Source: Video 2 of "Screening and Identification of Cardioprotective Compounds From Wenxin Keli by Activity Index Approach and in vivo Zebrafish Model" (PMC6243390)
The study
The authors film the beating hearts of living zebrafish larvae to test a Chinese botanical drug, Wenxin Keli (WXKL), its fractions and single compounds. Some larvae are given terfenadine, a hERG channel blocker, to disturb the heartbeat; others get terfenadine plus the drug or a fraction; control larvae get neither.

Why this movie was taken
It shows a larva of the normal (control) group, for comparison with the terfenadine and WXKL groups. The caption calls it a vertical view; a companion movie gives a side view. The larva is from the Cmlc2-GFP transgenic line, which makes GFP (green) only in the heart muscle. GFP marks the tissue and does not report calcium or voltage. By the methods, larvae are kept in PTU and filmed at about 72 h after fertilisation on an inverted fluorescence microscope, 100 images at 10 or 20 frames per second; which rate was used here is not stated. Single panel, no clock or scale bar; the file contains repeated frames, so playback speed may not be real time.

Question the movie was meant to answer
How does the heart beat in an untreated larva, in rate, rhythm and change of shape?

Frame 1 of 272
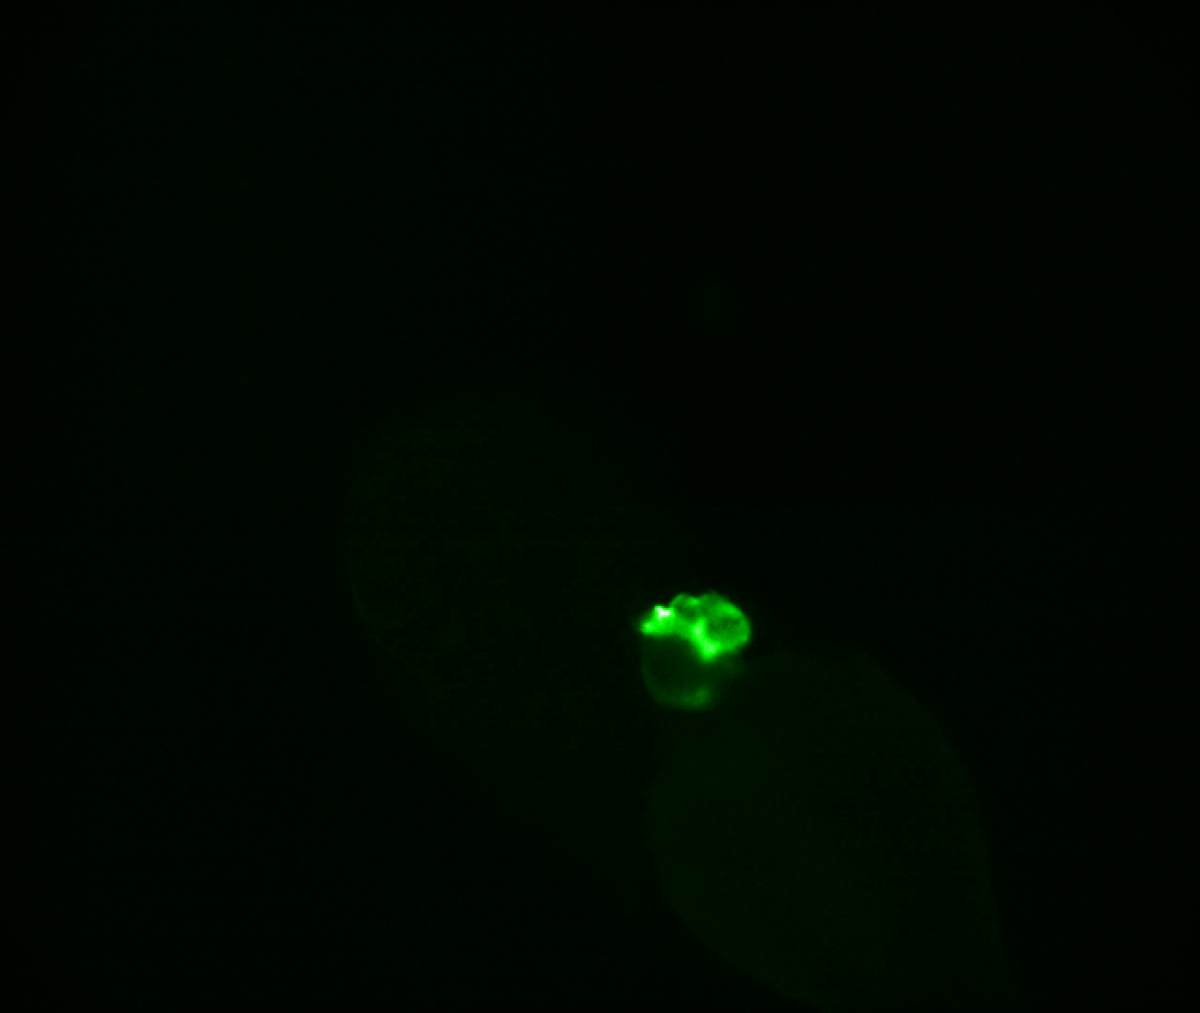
A two-chambered larval heart is beating between the head and the yolk, and this untreated animal sets the baseline for the drug comparison. Cmlc2-GFP marks the cardiomyocytes: the bright, thick-walled chamber is most likely the ventricle, and the dim, thin-walled sac beside it the atrium. The side-by-side layout fits a heart that has already looped. The brightness reports how much labelled muscle lies in the light path and in focus, not electrical activity.

In zebrafish of this age, pacemaker cells at the venous inflow start each beat. Excitation crosses the atrium, slows at the atrioventricular canal so that the ventricle can fill, then spreads through the ventricle, which ejects blood toward the head. Repolarising current through hERG-type potassium channels ends the ventricular action potential. Blocking it, as terfenadine does, can leave the ventricle refractory when the next atrial impulse arrives, slowing the heart or dropping beats. A control should therefore show one ventricular contraction per atrial contraction.

Here the atrium is broadly rounded around a dark lumen, so it is probably well filled. The ventricle is smaller, with an indented outline and dense muscle along the side facing the atrium, which suggests it is at least partly contracted. One frame cannot establish phase, rate or rhythm.

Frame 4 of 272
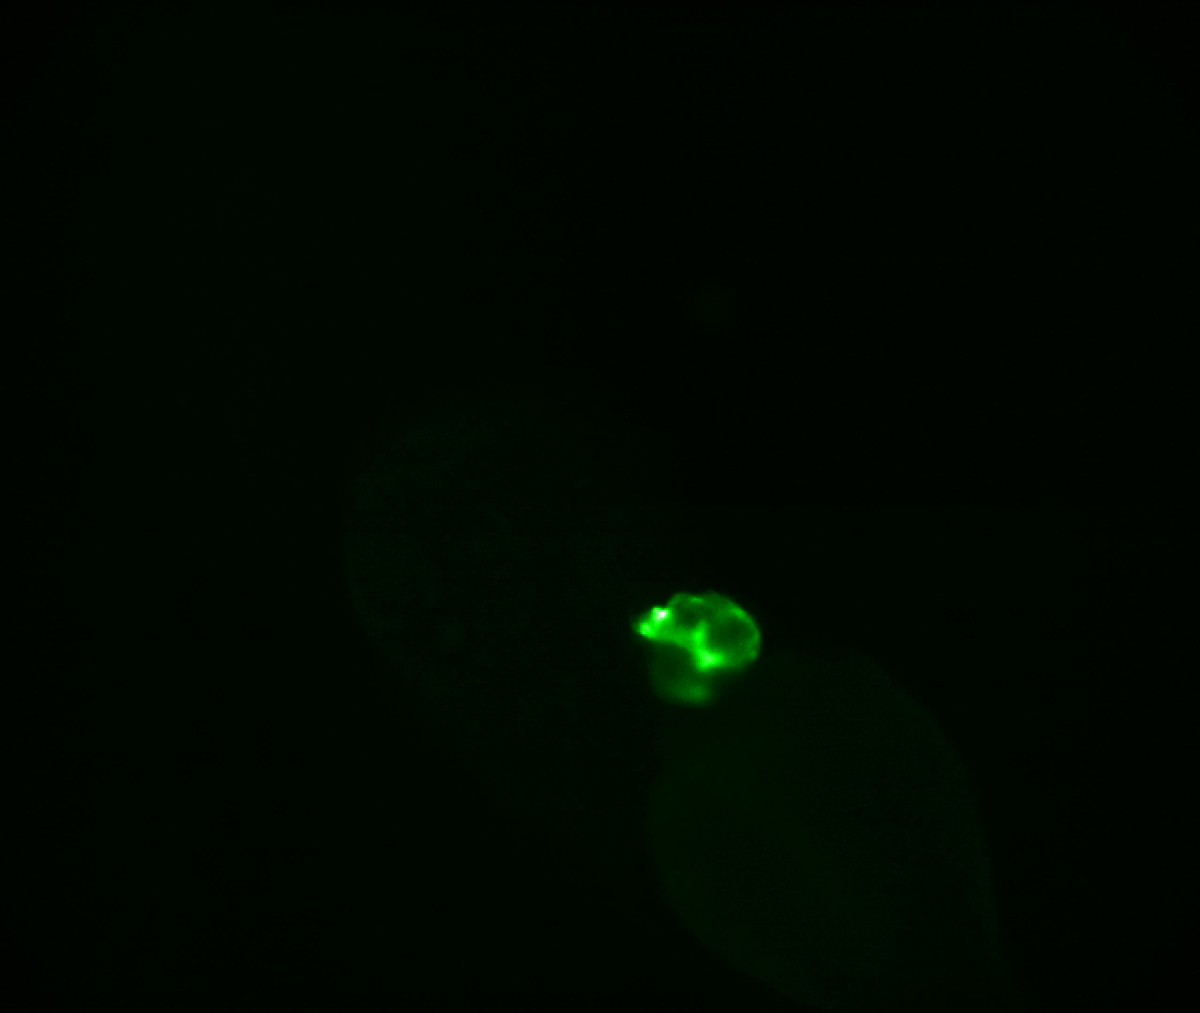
The atrium contracts and fills the ventricle, so the heart moves from the end of a ventricular beat into late diastole. At first the atrium stays full and the ventricle stays small, though its lumen begins to clear, which suggests that its muscle is already relaxing. Then, within one frame step, the atrial wall draws inward and its dark lumen shrinks, while the ventricle bulges toward the yolk and opens dark cavities inside a thinner, smoother wall. One chamber shrinking as its neighbour grows is what blood crossing the atrioventricular canal would produce, although the blood itself is unlabelled. It also supports the chamber identities given earlier.

The ventricular cardiomyocytes have probably repolarised and cleared calcium, leaving the wall compliant enough to stretch. GFP looks dimmer over the cavities because the same muscle is spread over a larger wall, not because expression fell. The abrupt step fits a fast atrial contraction, but repeated frames prevent timing it.

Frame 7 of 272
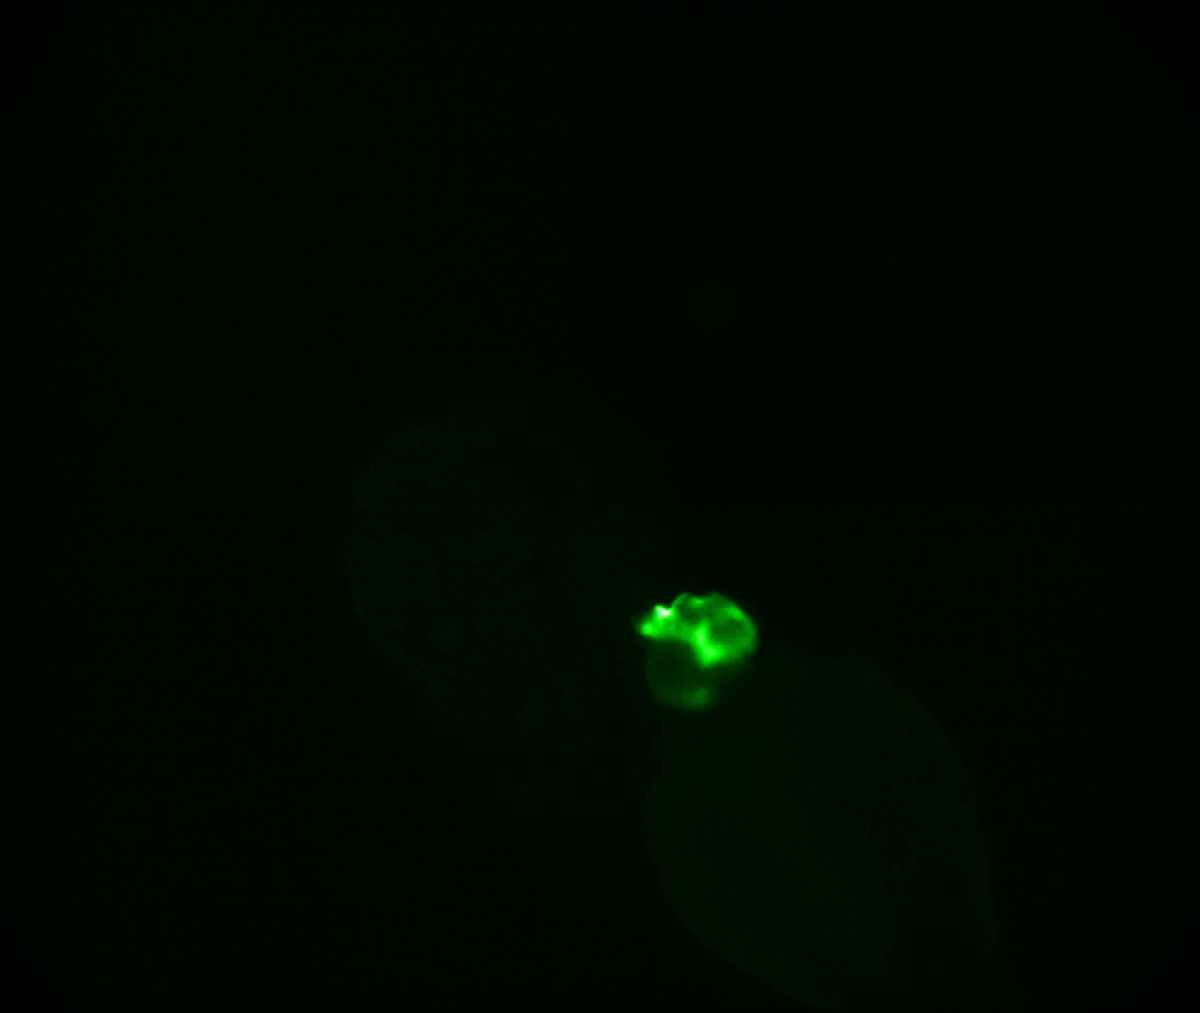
The ventricle is well into its contraction while the atrium relaxes and refills, so the heart has passed from filling to past the middle of ejection. The ventricular outline has already lost about two thirds of what it will lose in this beat. The wall facing the yolk moves inward, the main cavity narrows and the labelled muscle around it looks thicker and brighter, as expected when the same cardiomyocytes shorten and crowd together. The end toward the head, probably the outflow side, moves little. The ventricle still holds a clear lumen, so emptying is incomplete.

The atrium widens and its dark lumen reopens. Venous return probably fills it, perhaps helped by the ventricular base pulling away, since the bright muscle bordering the atrium shifts toward the ventricle. Backflow across the canal could also enlarge the atrium, and unlabelled blood cannot exclude it; flow reversal across the valves has been recorded in larvae of this age [PMC8284633].

Atrial contraction followed by ventricular contraction fits conducted excitation: calcium release has probably activated the ventricular sarcomeres after the atrioventricular delay. This is one coupled sequence, not yet evidence of a regular rhythm.

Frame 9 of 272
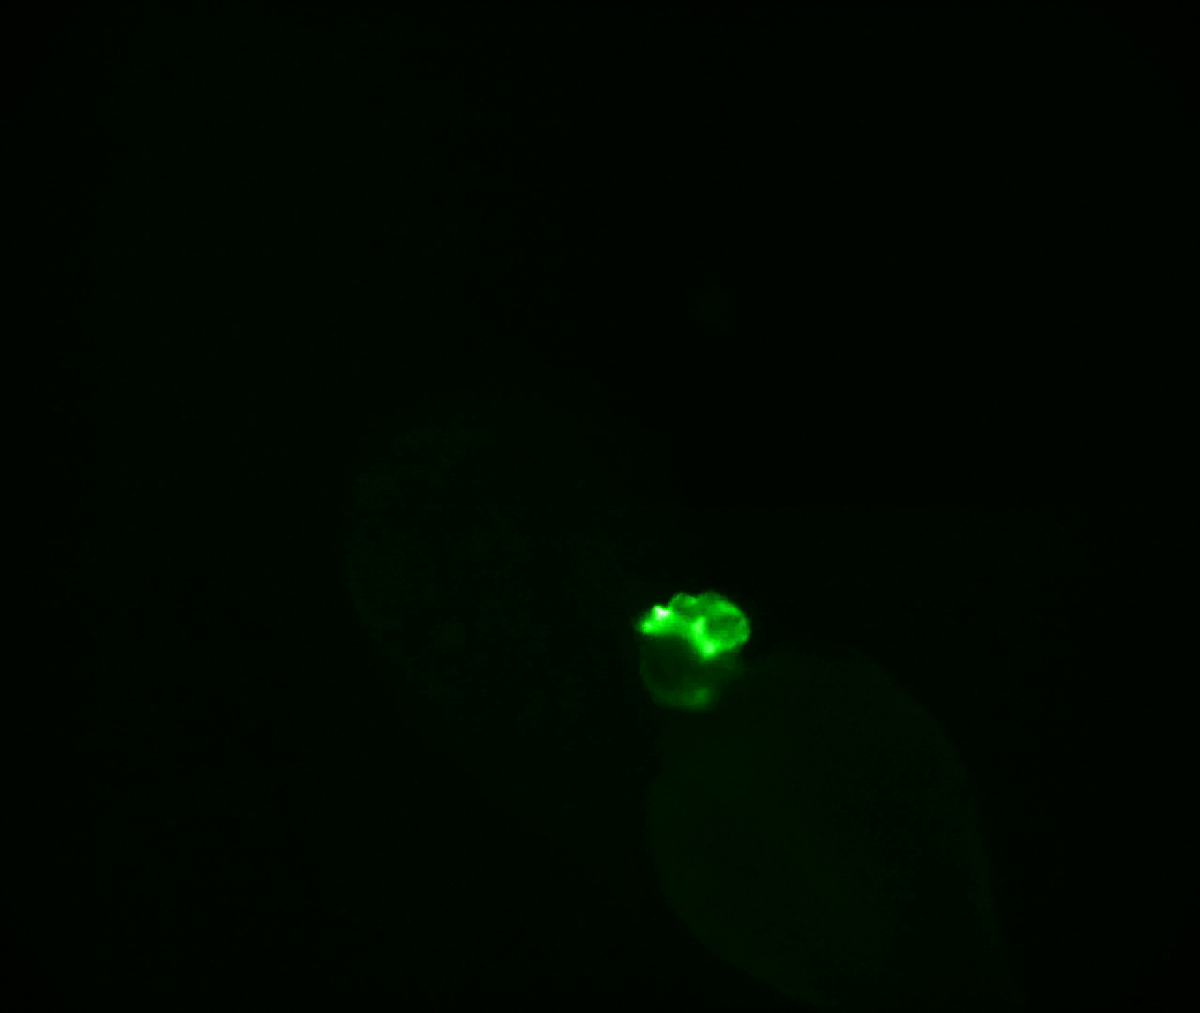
The ventricle finishes ejecting while the atrium fills, so the heart reaches the end of this systole. The ventricular wall facing the yolk and the bright muscle bordering the atrium both draw inward to about their furthest positions, and the main cavity is reduced to a narrow space. The whole ventricular outline is now roughly 29% smaller than at frame 4. Its head-side end again hardly moves, so shortening is concentrated in the yolk-side part of the chamber. Tethering of the outflow end to the arterial trunk could cause this, and so could stronger contraction near the apex, which light-sheet work found in larvae of this age [PMC8284633]. Sarcomeres are presumably still shortened here, as the action potential plateau ends and hERG-type current begins to repolarise the cells.

The atrium broadens toward the head and into the space the ventricle vacates beside the yolk, while its far wall stays in place, probably held near the venous inflow. Expansion on the ventricular side strengthens the idea that the contracting ventricle helps draw venous blood in, although backflow remains possible. The atrium's thin muscle is evidently relaxed and compliant while the ventricle contracts, the alternation expected of conducted beats.

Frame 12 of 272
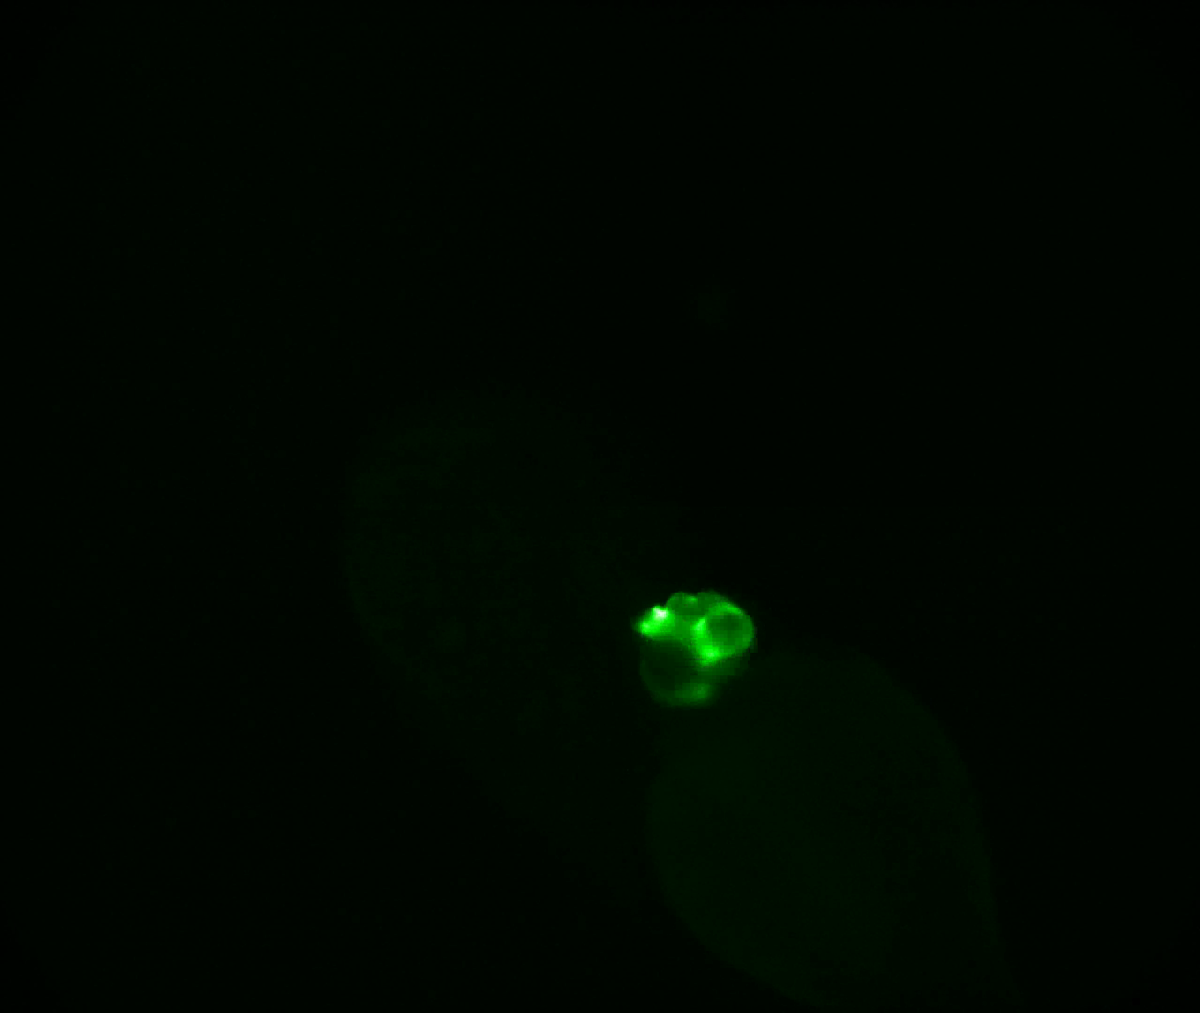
The ventricle is now relaxing and refilling, so the heart has turned from systole into diastole. The ventricular wall facing the yolk moves outward, the main cavity becomes rounder and darker, and the wall around it looks smoother and thinner. The outline has regained a little under half of what it lost in ejection. The bright muscle bordering the atrium also shifts back toward the atrium. In the cardiomyocytes, hERG-type current has probably helped repolarise the membrane while calcium is taken back up, letting the sarcomeres lengthen.

The atrium has already given up about a third of the area it will lose. Its far wall, away from the ventricle, has drawn inward, whereas its head-side wall has hardly moved. The far wall moves toward the ventricle while the muscle between the chambers moves the other way, so the atrium is being squeezed rather than carried along. Atrial contraction has therefore probably begun, perhaps from the inflow side, and adds to any recoil of the ventricular wall. The head-side ventricular muscle again stays nearly in place.

The ventricle has now filled, ejected and begun to refill, consistent with relaxation after a beat, but regularity needs more cycles.

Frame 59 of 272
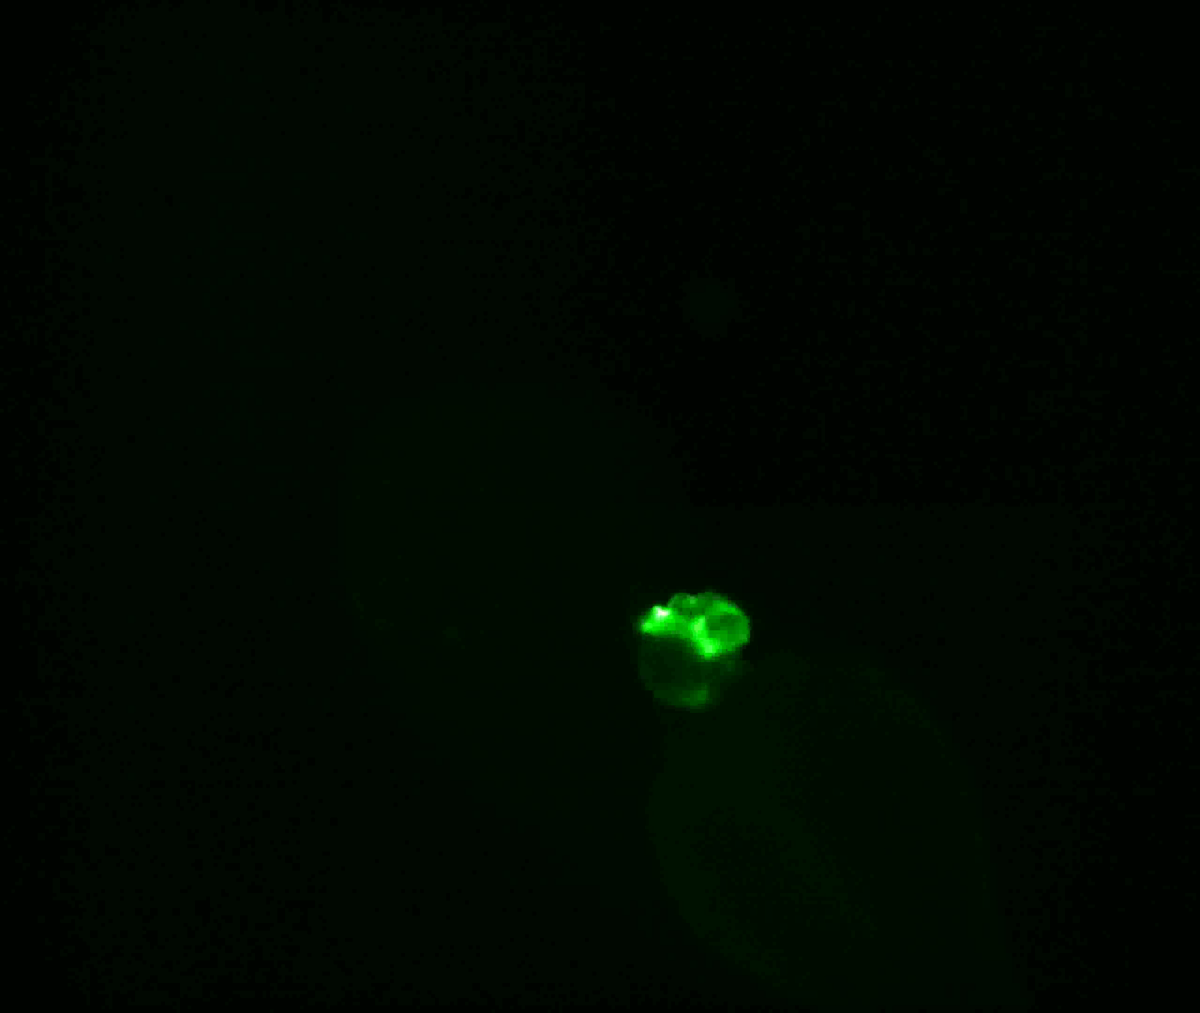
The heart is still beating in the same alternating pattern five fillings later, and at this moment the ventricle has just passed its smallest size beside a full atrium. Its outline is still nearly minimal, but its lumen looks clearer and its wall a little less dense than at the end of ejection, so the cardiomyocytes are probably starting to relax. In the latest cycle the ventricle opens from its small state while the atrium draws in, then narrows over a longer part of the cycle as the atrium widens again. Each of the five ventricular fillings since frame 12 coincides with one atrial contraction, the coupling expected when the ventricle has repolarised before the next impulse arrives. This agrees with intact hERG-type current but does not measure it.

The ventricle returns to similar filled and contracted sizes, and the atrium shows no lasting swelling, so neither chamber appears to be dilating or weakening. The head-side muscle remains nearly still. Brief filling and slower emptying fit an atrial push followed by sustained ventricular activation, although each beat is sampled by only three or four different images. The cycle lasts just under ten file frames with no beat missing; turning that into a heart rate depends on the unstated capture rate.

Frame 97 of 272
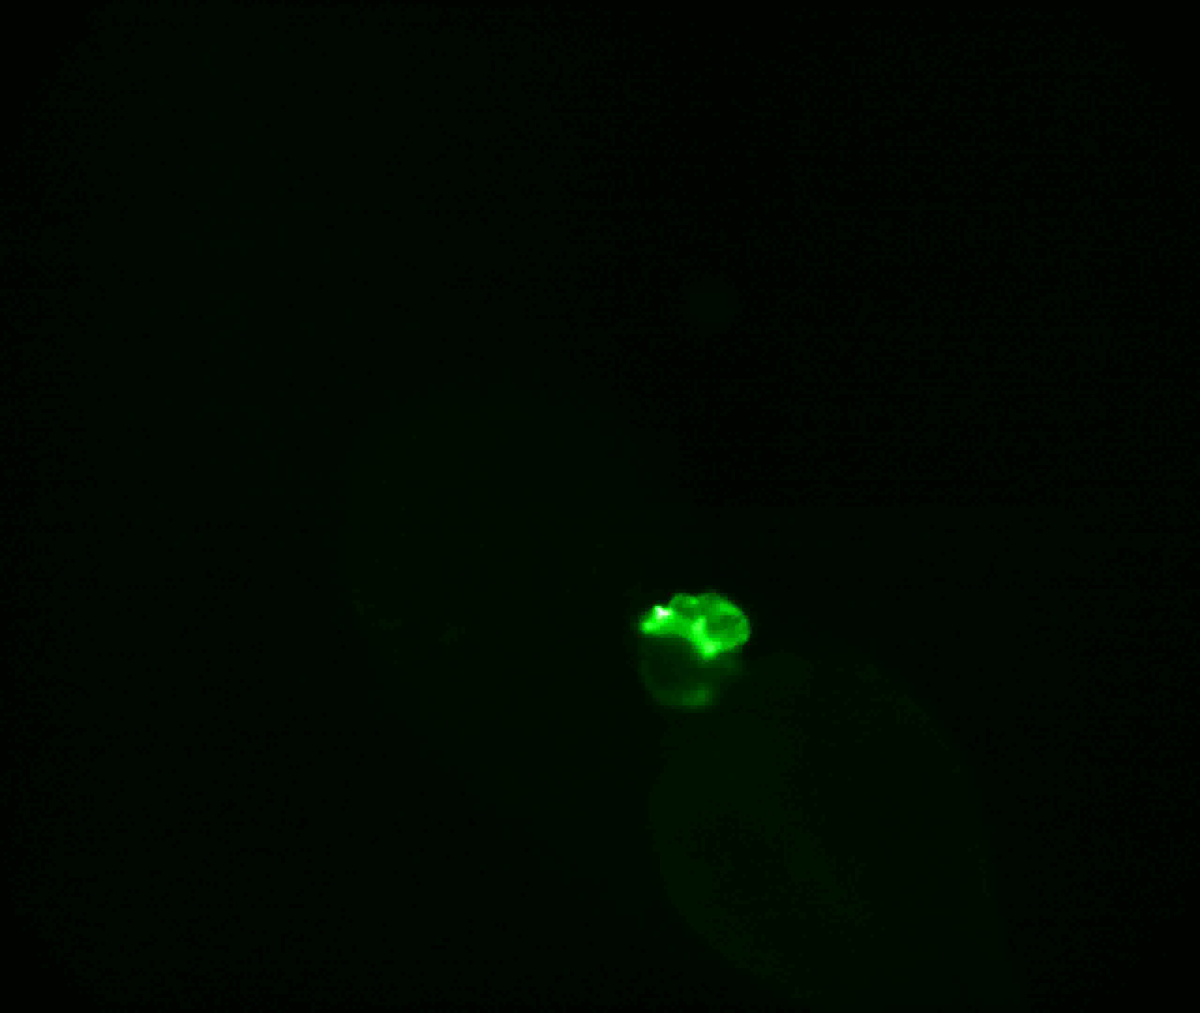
The heart keeps the same beat, with no visible decline in filling or emptying. In the latest cycle, the atrium draws in as the ventricle swells toward the yolk, then widens again as the ventricle shortens to its earlier small outline. The atrium and ventricle have each completed four such contractions since frame 59, so conduction still appears one-to-one, without the extra atrial beat that a refractory ventricle could leave.

The ventricle now has a narrow, wedge-shaped lumen and thick wall, at the smallest outline of its cycle, so it is at the end of systole. This is slightly earlier in the cycle than frame 59. Just before filling, the ventricular lumen clears while the outline stays small, probably because the cardiomyocytes relax before atrial blood stretches the wall.

Four beats in about 38 file frames, none missing or extra, fit a steady pacemaker with a cycle of just under ten. Real heart rate still depends on the capture rate.

